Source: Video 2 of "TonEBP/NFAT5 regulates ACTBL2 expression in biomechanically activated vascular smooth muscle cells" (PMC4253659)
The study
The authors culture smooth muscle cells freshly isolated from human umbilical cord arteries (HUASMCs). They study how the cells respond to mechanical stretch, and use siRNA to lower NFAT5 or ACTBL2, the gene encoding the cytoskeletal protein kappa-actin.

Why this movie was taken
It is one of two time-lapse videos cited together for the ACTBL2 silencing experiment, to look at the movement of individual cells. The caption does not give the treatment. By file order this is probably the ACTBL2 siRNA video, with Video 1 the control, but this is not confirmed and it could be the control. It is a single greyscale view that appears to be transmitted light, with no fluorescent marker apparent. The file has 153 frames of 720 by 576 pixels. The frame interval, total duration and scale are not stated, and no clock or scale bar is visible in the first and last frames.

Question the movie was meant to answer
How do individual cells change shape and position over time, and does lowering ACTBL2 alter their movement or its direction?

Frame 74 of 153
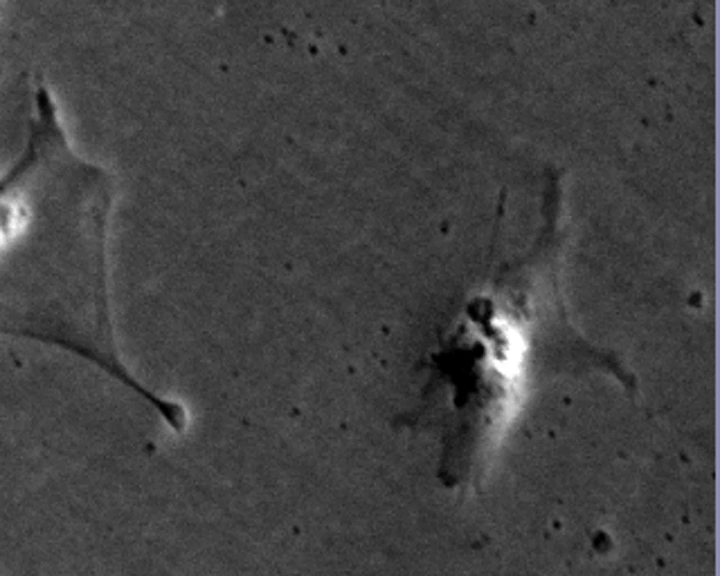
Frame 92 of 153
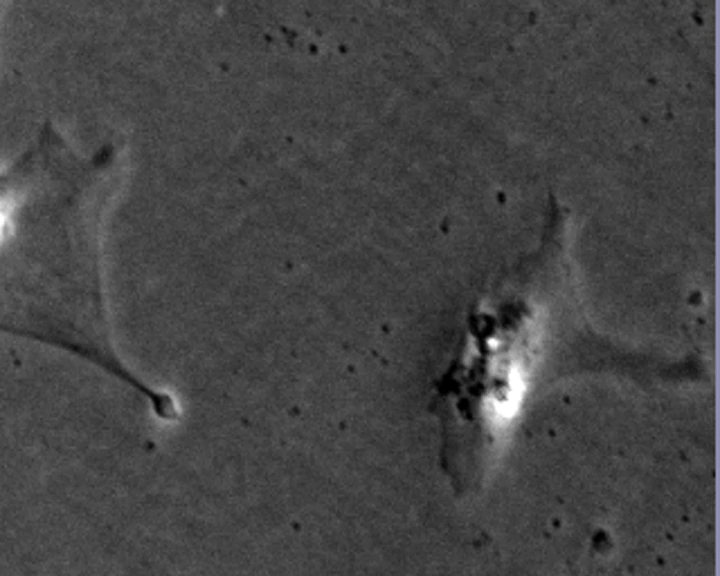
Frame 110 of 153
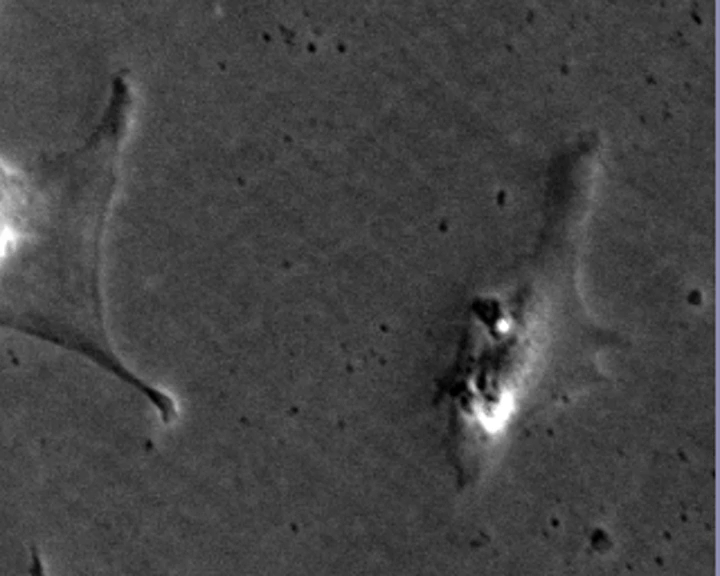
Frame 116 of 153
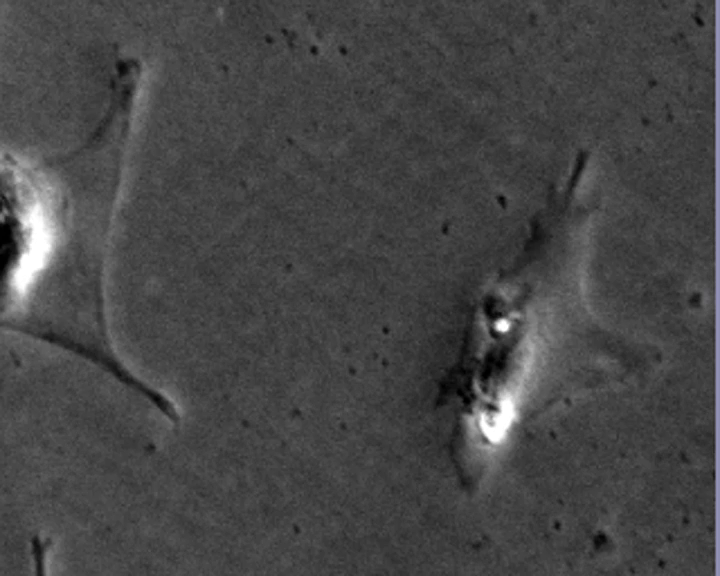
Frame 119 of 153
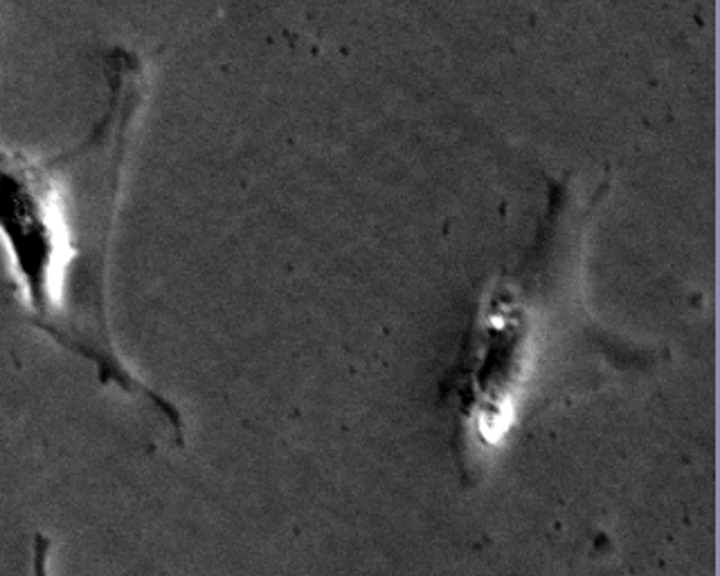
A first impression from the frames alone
Body contents slide away from the new protrusions, possibly rearward nuclear positioning after a polarity reversal. Seen: from about 65-68 new arms grow near the old tail and on the flank away from the neighbour. The brightest part of the body still moves on toward the original front until about 104, then stops there. The outline of that old front hardly changes after about 82 and it stops protruding. The notes treat this as contents moving 'the old way'. Established: in several polarising cell types the nucleus is moved rearward, away from a new leading edge, by actin retrograde flow. Inference: if the bright region holds the nucleus, the cell may have reversed polarity, turning its old front into a quiet rear with the nucleus placed there, rather than failing to follow its arms. Residual forward momentum of the old polarity, or passive flow of cytoplasm as the rear was drawn in, could give the same picture.

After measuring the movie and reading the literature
Nucleus-like body slides opposite to new cell arms
In one muscle cell lacking kappa-actin, new arms grew from the back and side, and the likely nucleus paused, then slid the other way into the now quiet old front and stayed there, while in the neighbouring cell the body finally followed the arms.

What cannot be tested comes first. There is no DNA, actin or centrosome label, so that the moving body is a nucleus, and what drives it, are inferences. There is one reversal event, in one of two cells. The neighbour goes against a rule: its body stays well back while its arms are out, then moves about 112 px toward them at 111-141.

The cell shown is ACTBL2-silenced: the supplement labels Video 2 so and calls its migration ineffective, with disordered lamellipodia.

The movement is real. Because the bright cap is near saturation, I followed the dark nucleolus-like speckle inside it, after removing jitter of about 2 px. It travels toward the original front at 4.4 px/frame from 31 to 51, largely together with the trailing body, stands still from 51 to 67, moves again at 2.0 and 2.6 px/frame and stops at about 99. It stays there to 144, the last real frame.

New arms appear a little earlier than the reader said: a flank wedge at about 50-56 and a faint upper arm at about 60-63, during the pause. The second run overlaps with flank-arm growth, but that arm's second cycle brings no further step. The old front makes a last extension at 63-71, withdraws by 75 and then only creeps back.

Is this merely cytoplasm pulled along by the retracting tail? At 67-78 that is possible: a tail vesicle and a clump move too. At 78-99 it is not enough: the body moves 49 px, the vesicle 5 and the clump 13. Later the vesicle moves the opposite way. So one body shifts selectively, not 'body contents' in general.

The reader's own refuting test, unchanged speed from before the arms, is not met, so carry-over is weakened; it is not excluded, since the direction is the same. I favour reversal of protrusion with the likely nucleus at the new rear, at about 50%. It may be a temporary excursion, as the neighbour warns, and the cell does not migrate the new way by 144.

The final layout is ordinary. The body ends 0.22-0.29 from the old front; the control cell's nucleus-like oval lies about 0.30 from its rear, and the paper's DAPI images show nuclei behind the front. Nuclear movement away from the leading edge is well described in fibroblasts, delayed nuclear turning in osteoblasts and independent nuclear excursions in glioma cells. In what I read, the paper describes disordered migration but not nuclear movement. This is one unlabelled example of a known kind.

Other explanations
1. Tail release, with cytoplasm pulled forward (about 25% as main cause). For: tail vesicle and clump move with the body at 67-78. Against: in 78-99 the body moves 49 px and the vesicle 5.
2. Residual old-front momentum: a delayed second stroke of ordinary stepwise migration (about 15%). For: same direction as run 1; the old front made a last extension to the image edge at 63-71. Against: a 16-frame pause, and the main run follows withdrawal of that front by about 75.
3. A passing backward excursion, as in auto-reverse nuclear movement (PMC3972233) or the neighbour, whose body stayed back and then caught up (about 10%). For: the neighbour, and the movie ends with the arms still out. Against: 45 frames parked with no return.
4. Collapse of the old front pressing contents back: rejected, it would push the body upward.
5. Optical change of the saturated cap, or stage drift: rejected (speckle moves with it; no drift).

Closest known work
Nearest: PMC8043254 (opened, passages): in fibroblasts, actin retrograde flow and LINC-linked dorsal cables move the nucleus away from the leading edge. Same geometry; differs in wound-edge cells with markers. Left as new: only that a nucleus-like body does this once during a spontaneous reversal in an ACTBL2-silenced smooth muscle cell that does not then migrate.
PMC9120458 (opened, passages): same nuclear movement, with ER shielding.
PMC7463699 (opened, passages): label-free phase imaging; nucleus slightly rearward and moved to the rear in polarising fibroblasts. First polarisation, not reversal.
PMC5482063 (opened, passages): induced repolarisation; the centroid changes direction gradually before the nucleus turns sharply; there the cell does migrate the new way.
PMC3972233 (opened, passages): nuclear movement relative to cell extensions in bipolar glioma cells; cites 'auto-reverse nuclear migration' in glioma and primary fibroblasts (Szabo 2004, not opened).
PMC7870945, PMC8495414 (openings seen in search only): ACTBL2 and motility in cancer cells; no nuclear positioning in those openings.

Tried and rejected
Bright-peak and blob centroid tracking: rough check only, the blob is near saturation and merges with neighbours at 65-75. Whole-cell mask and centroid: rejected, loose outline and leaks to the border. Automatic arm-tip calls: unreliable because of fixed debris and the border line; replaced by kymographs and gain-raised frames. Early vesicle track: the tail vesicle moved 168 to 218 in frames 31-49, so run 1 was largely shared with the trailing body. Added after review: neighbouring cell as a second case, which went against a rule; rear-to-front position in main and control cell, which agreed. Its automatic lower-arm tip failed after 131. Searches for reversal plus nucleus found no smooth muscle case.

